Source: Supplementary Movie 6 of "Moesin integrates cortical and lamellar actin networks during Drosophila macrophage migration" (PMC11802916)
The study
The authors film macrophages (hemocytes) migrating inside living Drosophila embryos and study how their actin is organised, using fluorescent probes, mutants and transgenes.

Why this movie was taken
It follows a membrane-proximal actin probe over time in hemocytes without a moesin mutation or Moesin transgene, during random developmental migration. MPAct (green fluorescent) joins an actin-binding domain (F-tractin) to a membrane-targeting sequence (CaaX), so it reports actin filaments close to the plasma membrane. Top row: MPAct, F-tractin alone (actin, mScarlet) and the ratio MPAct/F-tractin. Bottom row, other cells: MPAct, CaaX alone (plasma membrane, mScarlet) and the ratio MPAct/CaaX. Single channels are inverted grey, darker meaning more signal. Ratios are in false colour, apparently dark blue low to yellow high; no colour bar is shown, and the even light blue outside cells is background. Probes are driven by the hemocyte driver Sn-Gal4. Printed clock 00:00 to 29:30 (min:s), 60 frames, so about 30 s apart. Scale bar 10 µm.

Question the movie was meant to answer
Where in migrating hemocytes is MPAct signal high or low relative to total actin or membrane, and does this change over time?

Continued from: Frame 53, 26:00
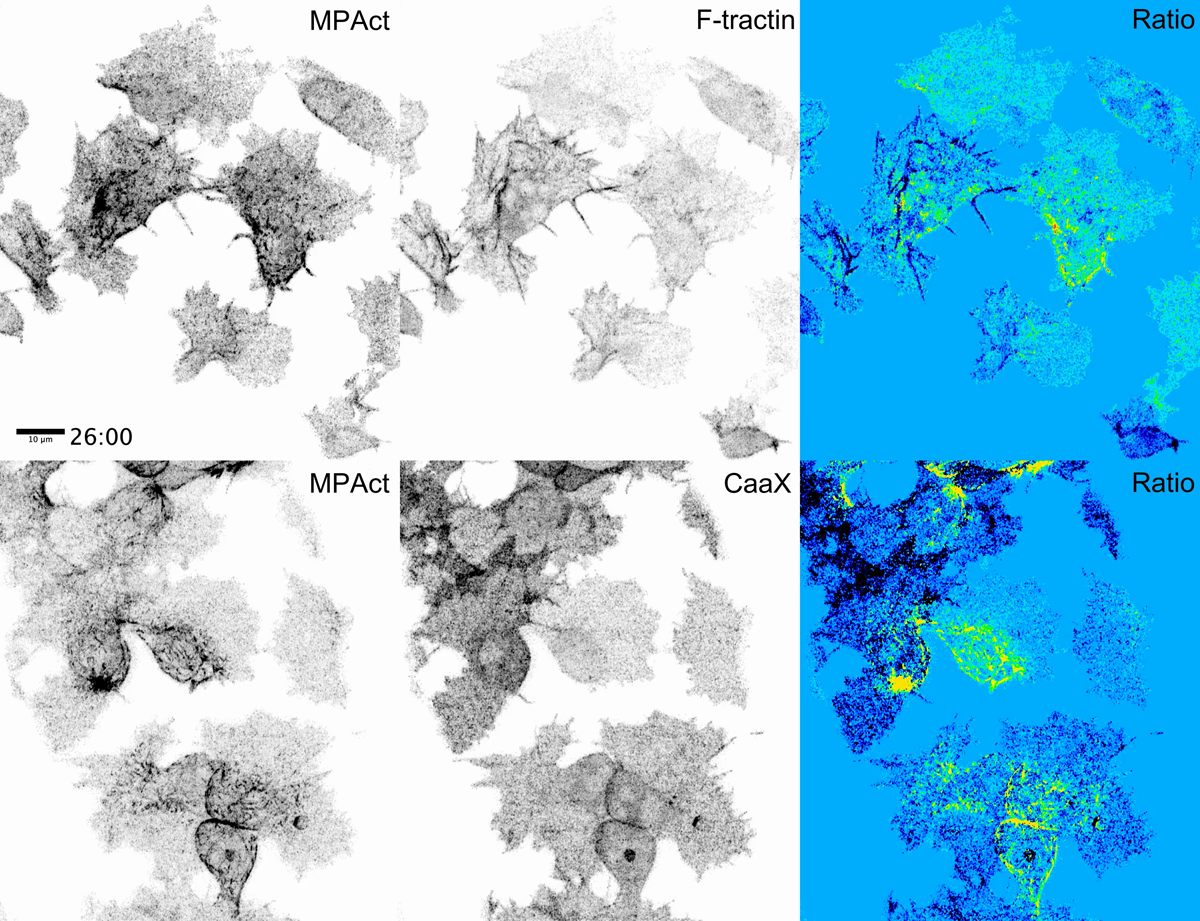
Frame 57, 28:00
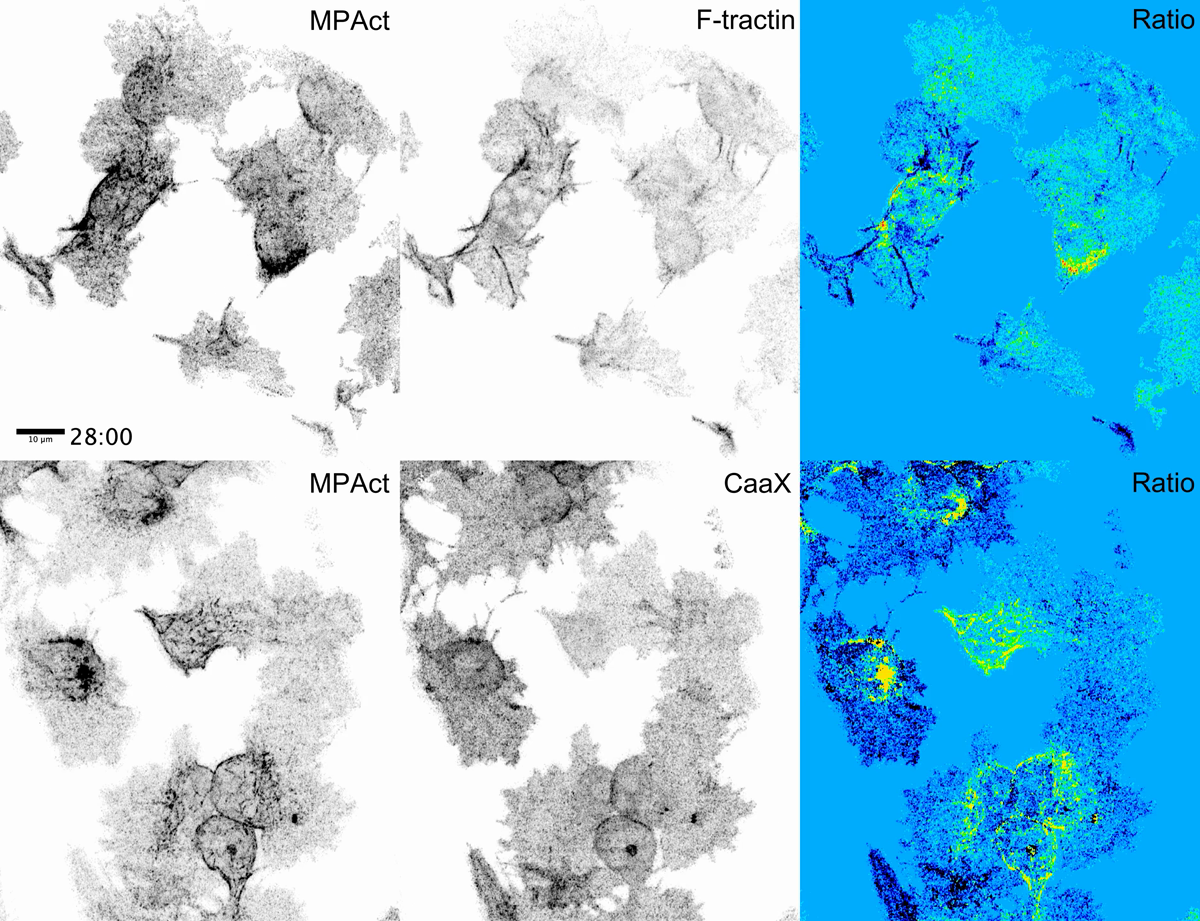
The hemocytes let go on one side while spreading into new neighbours on the other, and membrane-proximal actin gathers mostly on the releasing side. The right-hand cell shows this best: its lamella reaches the cell beyond it by 27:00, while MPAct in its tapered tail compacts into a high-ratio cap at the trailing end, strongest at 27:00 and still present at 28:00. F-tractin marks the tail's spikes but shows no matching cap, which fits rearward cortical flow.

The central F-tractin cell loses its spiky lamella and narrows. Its strand to the right-hand cell thins to a faint thread, while a low-ratio cable reconnects it to the lower-left neighbour. MPAct outlines its body.

The uppermost CaaX cell fires another MPAct focus at 27:00, about 1.5 min after its last, and by 28:00 it has moved and begun to open into an arc, again without matching CaaX. In the CaaX-bright cell, gaps from 26:30 widen until only membrane threads remain above. Its focus moves from the lower pole to the body's flank by 28:00, with a high-ratio arc facing the gap, so the densest focus need not mark the release site. The paler neighbour spreads away into a low-ratio overlap, its MPAct-edged body drawn into a point. The lower pair's contact enrichment weakens as the lowest body rounds up, so it was transient.

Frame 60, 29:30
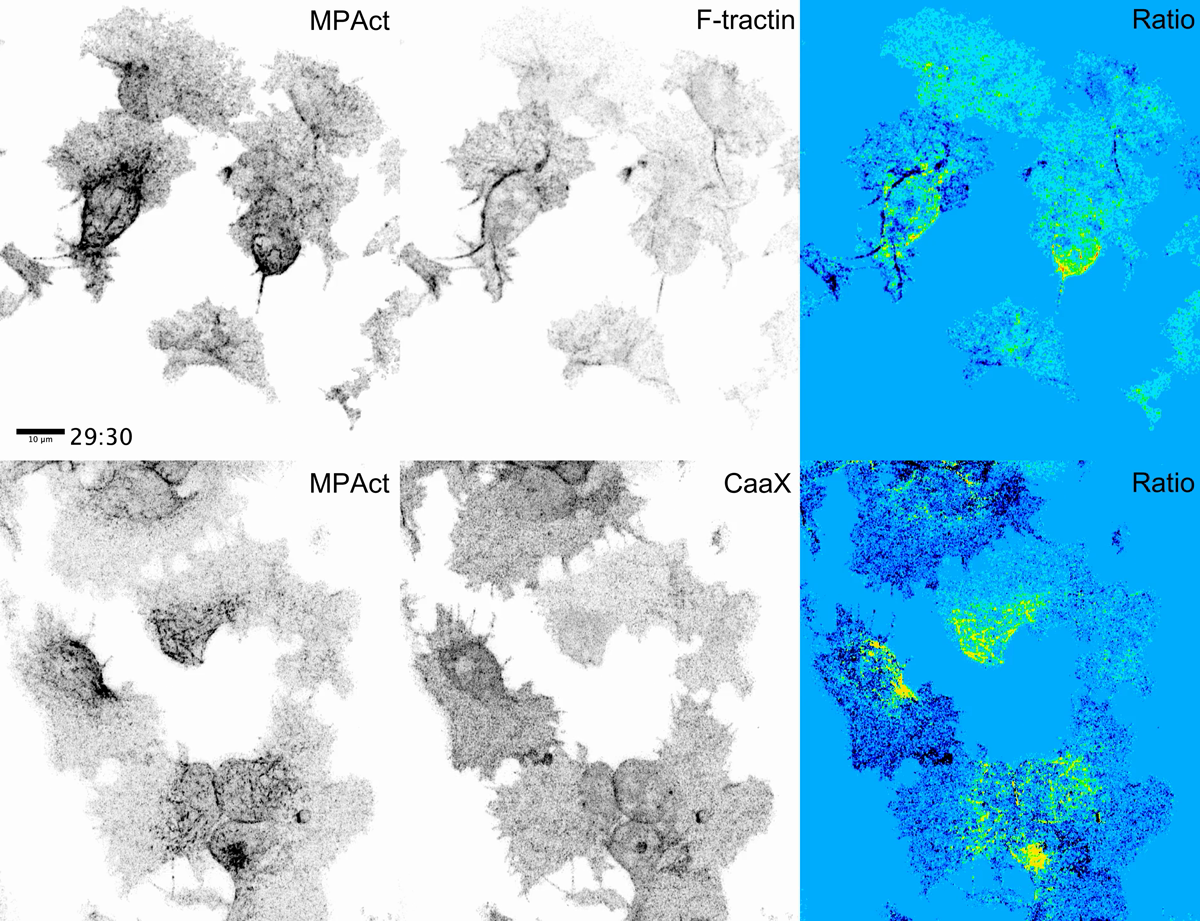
The hemocytes end the movie still cycling between release, respreading and local condensation of membrane-proximal actin. The right-hand cell rounds up its rear, and its MPAct cap loosens into a high-ratio rim above a thin, F-tractin-rich tail, probably a retraction fibre. The central cell loses its thread to that cell and opens a low-ratio, finely ribbed fan by 29:30. A thick, low-ratio cable curves along its MPAct-rich body.

The lowest CaaX cell keeps an MPAct outline until 29:00, then gathers a very high-ratio focus within 30 s without matching CaaX, while the uppermost opens its own. In the CaaX-bright cell, the focus becomes a wedge at the body end facing its new lamella, which reaches the lower group. Its paler neighbour retracts its taper as its lamella meets the uppermost cell.

Across the movie, most lamellae stay low relative to CaaX and thick bundles low relative to F-tractin, while body outlines, caps and foci are high. Averaged over whole bodies the difference is modest, and in hemocytes with weak F-tractin the lamella can match the body outside its patches. Foci often favour releasing faces, but not always, so contractile cortical flow probably explains them better than a fixed rear identity.

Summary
Hemocytes crawl by spreading thin lamellae, pulling with actin bundles and carrying a rounded body enclosed by cortex. Most lamellae stayed relatively poor in membrane-proximal actin and body outlines rich, while the cells repeatedly coupled, released and respread. The central F-tractin cell polarised by 02:00 with MPAct at its rear. A low-ratio cable linked it to the right-hand group at 05:30 and broke by 08:00-09:00. The MPAct strand of the lower CaaX hemocyte recoiled into a compact spot at 10:00-10:30, suggesting tension. The CaaX-bright cell formed a cap facing a loosening overlap at 16:00-16:30, and by 21:30 it and its neighbour formed mirrored wedges, which parted by 22:00. Brief, unsynchronised condensations appeared at 20:00 and from 23:00 to the end; the uppermost CaaX cell fired at 23:00, 25:30 and 27:00, so a cell can repeat within 1.5-2.5 min. By 27:00 the right-hand cell had an MPAct cap at its trailing end, which loosened into a rim by 29:30. Contractile cortical flow probably drives these changes, but myosin and force were not measured.

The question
Partly to clearly. The spatial pattern is clear relative to CaaX: MPAct is high on body outlines, caps and some retracting strands, and low over most lamellae (00:00, 07:00, 14:00, 29:30). Relative to F-tractin, it is high in patches on bodies and at some rears (07:00, 22:30, 29:30) and low along most spikes and cables, but the body-lamella difference is small in weakly labelled cells. It does change: patches condense, move and reopen within about 30-60 s (09:30-11:00, 16:00-17:30, 20:00). They often face withdrawing sides, but not always, so a strict rear rule is only partly supported. Uneven probe expression, saturated foci and separate cells in the two rows limit comparisons, and 30 s sampling is too coarse for a pulse period. Some panels repeat the previous time point (upper row at 24:00; lower row at 00:30 and 21:00), so nothing can be timed there. Moesin's role is not tested here; in the paper's Supplementary Movie 7, the one moesin-mutant hemocyte shown has a flattened body and weaker MPAct/CaaX over it than the control, consistent with Moesin holding this actin at the membrane.

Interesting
1. MPAct condenses into foci or asters without equal rises in F-tractin or CaaX (20:00, 23:00-24:00, 27:00, 29:30). These could be actomyosin pulses drawing cortex together, like the RhoA-paced myosin foci of the C. elegans zygote [PMC5354522]; local polymerisation at the membrane is an alternative. The condensations are well supported, the cause only moderately. Faster imaging with tagged myosin light chain and a Rho sensor, plus Rho-kinase inhibition, would test this.

2. Touching bodies gathered mirrored MPAct wedges before parting (21:30-22:00). Cortical tension may be shared across contacts and help trigger repulsion, as lamellar tension does in colliding hemocytes [PMC4398973]. Confidence is low, from one clear pair. Laser cutting of the contact should cause recoil and wedge dispersal if tension holds them; more collisions should be scored.

3. Thick F-tractin cables curve beside MPAct-rich bodies yet stay low in ratio (24:30, 29:30), suggesting distinct internal and membrane-linked networks. Confidence is moderate, because dense bundles could favour F-tractin over MPAct, and some spikes are high relative to CaaX (14:00). Swapping fluorophores, imaging all three probes in one cell and super-resolution imaging of filament-to-membrane distance would separate these explanations.

